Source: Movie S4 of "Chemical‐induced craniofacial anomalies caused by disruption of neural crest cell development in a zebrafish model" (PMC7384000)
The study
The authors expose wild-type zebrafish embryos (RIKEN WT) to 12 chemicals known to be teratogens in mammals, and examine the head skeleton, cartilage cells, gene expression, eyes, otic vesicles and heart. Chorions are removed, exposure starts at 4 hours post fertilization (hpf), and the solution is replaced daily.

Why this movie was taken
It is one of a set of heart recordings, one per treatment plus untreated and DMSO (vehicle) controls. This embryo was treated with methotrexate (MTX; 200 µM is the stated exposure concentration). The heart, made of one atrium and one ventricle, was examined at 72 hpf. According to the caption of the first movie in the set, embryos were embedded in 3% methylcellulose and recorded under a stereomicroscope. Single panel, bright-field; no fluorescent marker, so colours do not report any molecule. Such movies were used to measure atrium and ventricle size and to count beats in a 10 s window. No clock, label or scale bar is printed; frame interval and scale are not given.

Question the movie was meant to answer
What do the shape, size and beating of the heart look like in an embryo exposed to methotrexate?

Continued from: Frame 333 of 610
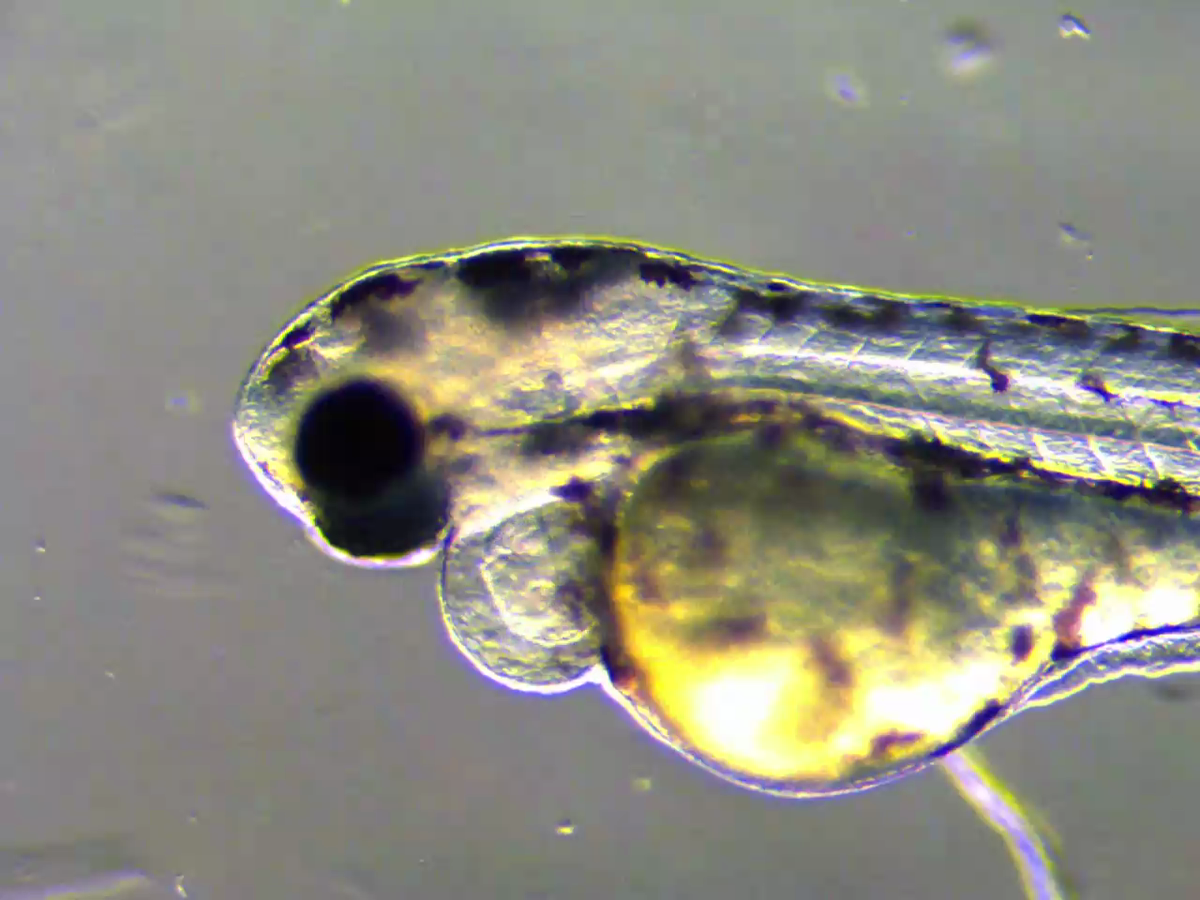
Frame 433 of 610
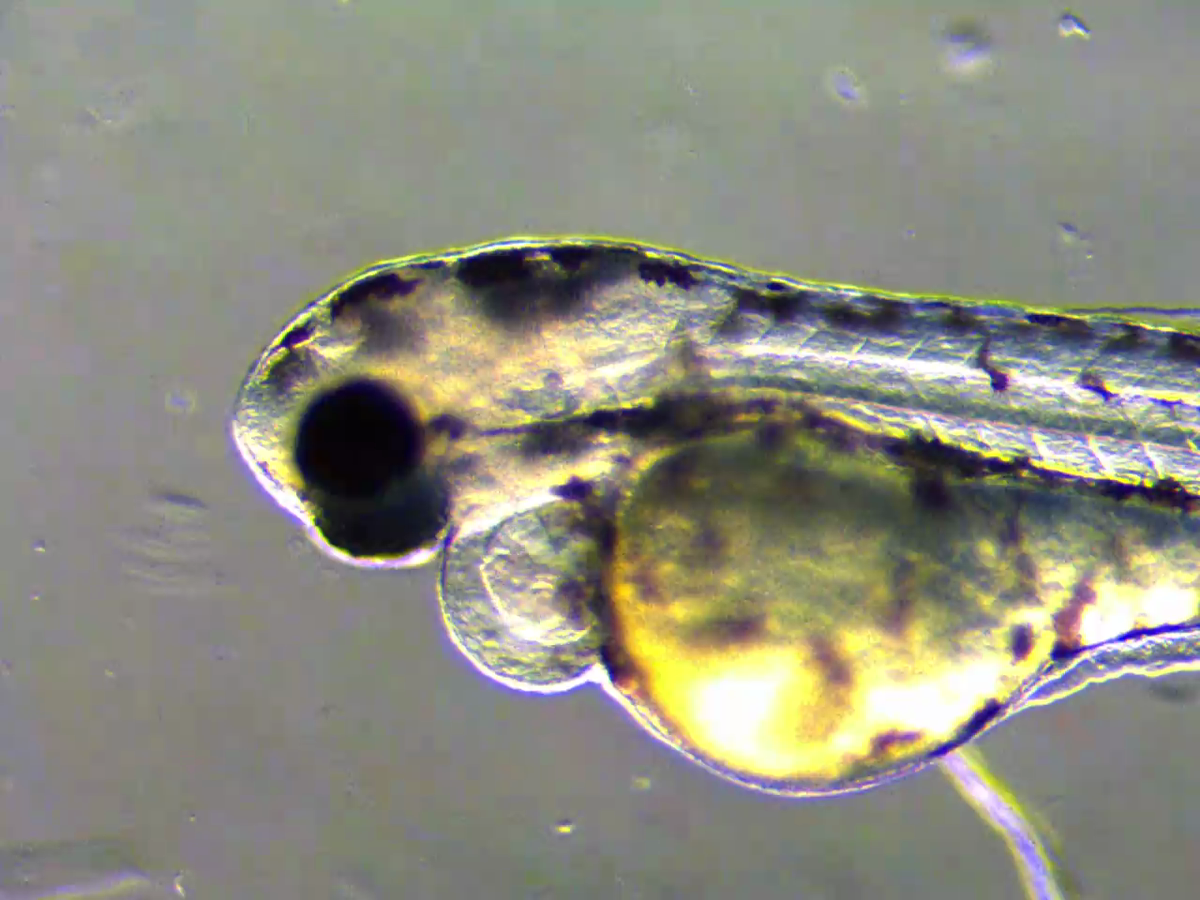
The heart's rhythm and working state have not visibly changed: after about five more beats, a cycle still takes roughly 20 frames. The front wall shortens over about five frames, the heart stays compact for about eight, and the wall has swung back toward the throat ten to twelve frames after the beat began. The heart then stays wide for about five frames or more before the next beat, so contraction and refilling fill a little more than half the cycle.

The internal fold sharpens again on the yolk side as the heart reaches its widest, then fades as the wall begins to move in. Its return at the same phase suggests a real structure, probably the atrioventricular junction or an overlapping atrial wall, but it still does not define two measurable chambers. The relaxed outline and swollen pericardial sac match the earlier state. Methotrexate's clearest association here therefore remains a curved heart in an oedematous cavity rather than unstable beating. The cycle is also close to that in the set's untreated (about 19 frames) and vehicle (about 21 frames) recordings, so slowing is unlikely if all were recorded at the same speed.

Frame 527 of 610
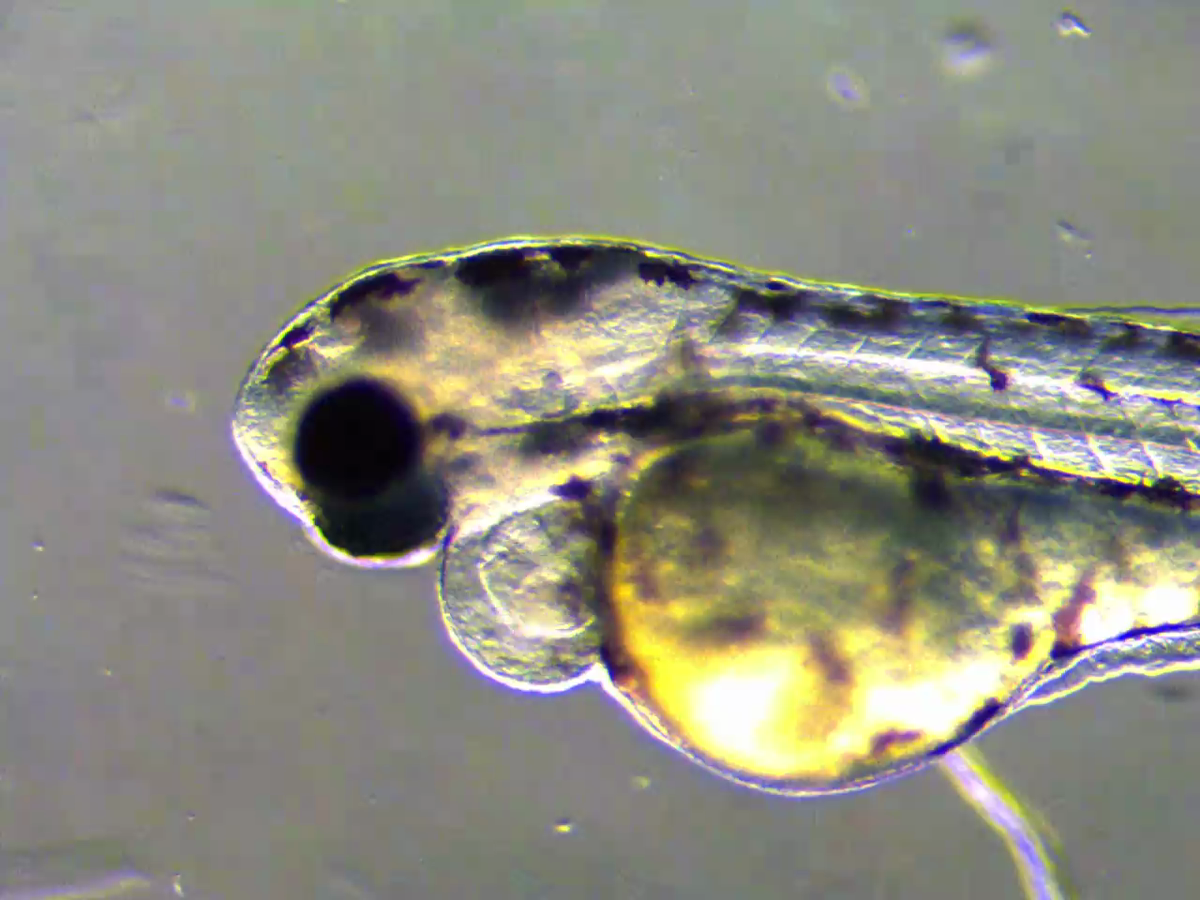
The heart is still holding its rhythm: after about five more beats a cycle again takes about 20 frames, and the relaxed wall returns to the same shape within an equally swollen pericardium. Pacemaker firing, conduction and relaxation therefore show no visible decline across some 26 beats.

Within this beat, the front wall stays wide for about seven frames, draws in over about six, remains compact for about six, then regains most of its width in only two or three. While that wall is compact, the shaded area beside the yolk looks broader, and it narrows when the heart is widest, in beat after beat. This could be the atrium filling while the ventricle empties, as expected of two chambers working in sequence, but overlying melanophores or shadow from the thickened wall could look the same. Methotrexate has left the beat regular and at a cycle length like that of the controls; whether it has reduced output remains unmeasured.

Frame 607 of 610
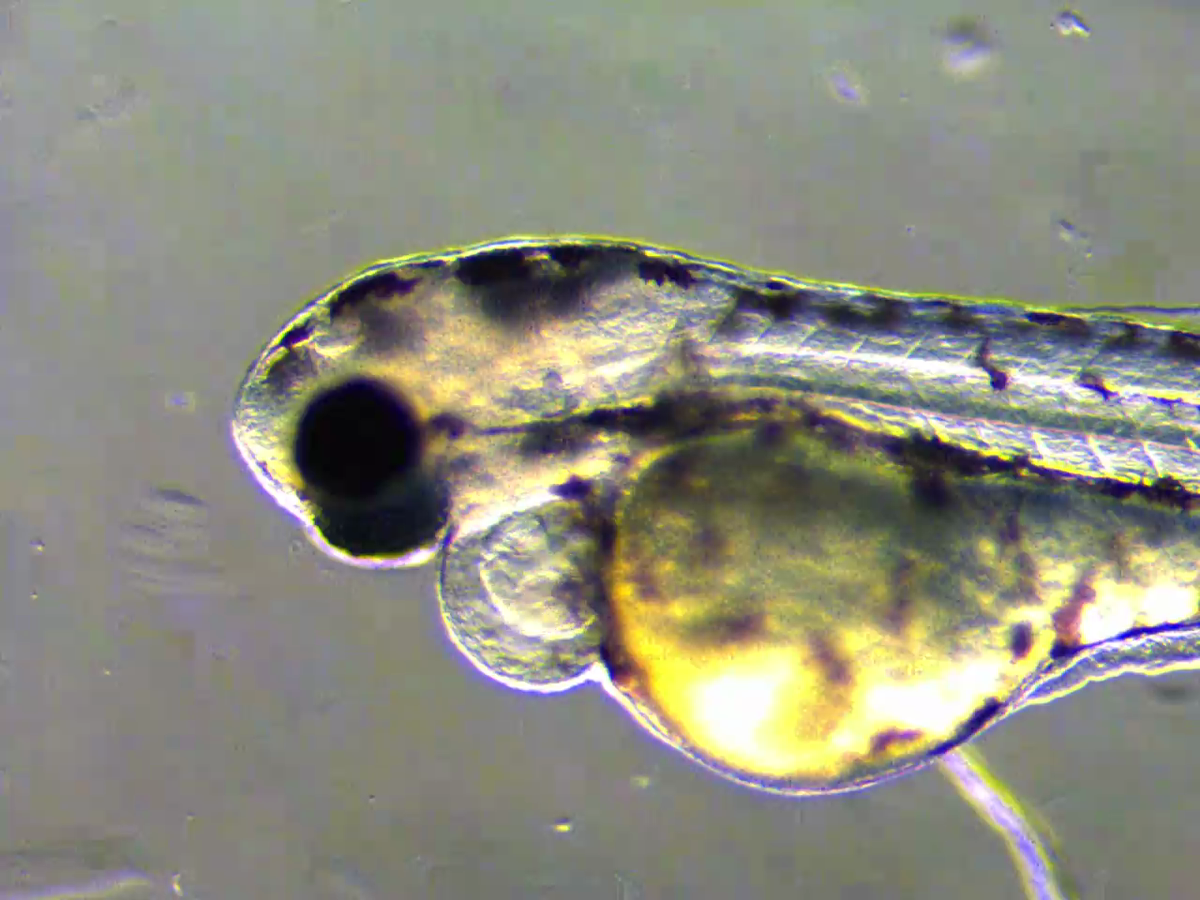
The heart keeps its rhythm to the end of the recording, with four more 20-frame beats and a return to nearly the same relaxed shape. The whole movie holds about 30 contractions, with no visible loss of pacing or contractility.

In this beat, the front wall draws in over about six frames, stays compact for about eight, then swings back toward the throat in only two or three. New pictures arrive only about every three frames, so phase lengths are less reliable than the cycle length. The quick reopening may reflect atrial contraction driving blood into a relaxed ventricle, helped by elastic recoil, but atrial shortening still cannot be seen separately.

Overall, this methotrexate-treated embryo has a curved, regularly beating heart with little visible blood, inside a persistently swollen pericardium. Its cycle length is like that of the untreated and vehicle embryos. That fits disturbed development of the heart, blood or fluid balance more than failed excitation, and delayed development remains possible. Separate chamber sizes, rate per minute and output need a clearer view and a time scale.

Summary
Pacemaker cells, normally at the venous inlet, excite coupled cardiomyocytes. The heart wall then shortens to drive blood forward and relaxes to refill. In this methotrexate-treated embryo, contraction is visible by frame 5 and reverses by frame 11. Cycles of about 20 frames recur through frame 607, and about 30 contractions can be counted. Two irregularities come from the recording. The picture freezes at about frames 11–26, at the same frames as in the untreated and vehicle movies. Near frames 285–298 two pictures are held; one beat appears about four frames late, the next comes correspondingly early, and none is missing.

The relaxed heart keeps its shape, and the swollen pericardium keeps its outline, so neither heart form nor oedema worsens during recording. Methotrexate blocks dihydrofolate reductase and so limits nucleotide synthesis in dividing cells. In other work, zebrafish given 200 µM developed ventral oedema and heart defects, and lower doses within the range tested gave linear or incompletely looped hearts (PMC3410756). Impaired growth or looping is therefore plausible here, but the movie does not show it, and delayed development could look similar.

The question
The movie answers partly. The heart is curved and two-lobed when widest, within an oedematous pericardium with a clear fluid margin (frames 1, 333, 433 and 607). It need not be small: the moving area is similar to that in the untreated and vehicle movies, while the sac is much larger and the eye about 60% as wide. Those size comparisons assume the same magnification.

The heart beats regularly, at about 20.1 frames per cycle, against 18.6 in the untreated and 20.9 in the vehicle embryo. If the movies share a frame rate, methotrexate has not clearly changed heart rate, though this is one embryo each. If the movie spans the 10 s counting window, the rate is about 180 beats per minute, as reported for zebrafish embryos at 42 hpf (PMC7838705); that duration is an assumption. Atrium and ventricle overlap, so their separate sizes, looping and firing order cannot be read. Ejected volume is not measurable.

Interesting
1. Little blood is visible in the filling heart (frame 231), whereas the controls show an obvious haemoglobin-rich pool near the yolk. Folate-deficient zebrafish have less haemoglobin and fewer erythrocytes (PMC5703520), but blood may be pooled elsewhere. Confidence is moderate that blood in the heart is reduced, low for the cause. A gata1 reporter, o-dianisidine staining and tail-vessel flow would separate these, and folinic acid rescue would test folate dependence.

2. Shading beside the yolk broadens while the front wall is compact and narrows when it is widest (frame 527), and a fold recurs at the widest phase (333, 433). This may be atrial filling opposite ventricular emptying, with the fold at the atrioventricular junction. Confidence is low to moderate, since overlapping walls could mimic it. Chamber-specific reporters in ventral view would test this.

3. A rounded lobe under the throat widens and shrinks nearly together with the main front wall (frames 127 and 231). It may be part of the ventricle or its outflow end, or an atrium overlapping in this view. Confidence is low. High-speed imaging with chamber and outflow markers would identify it.

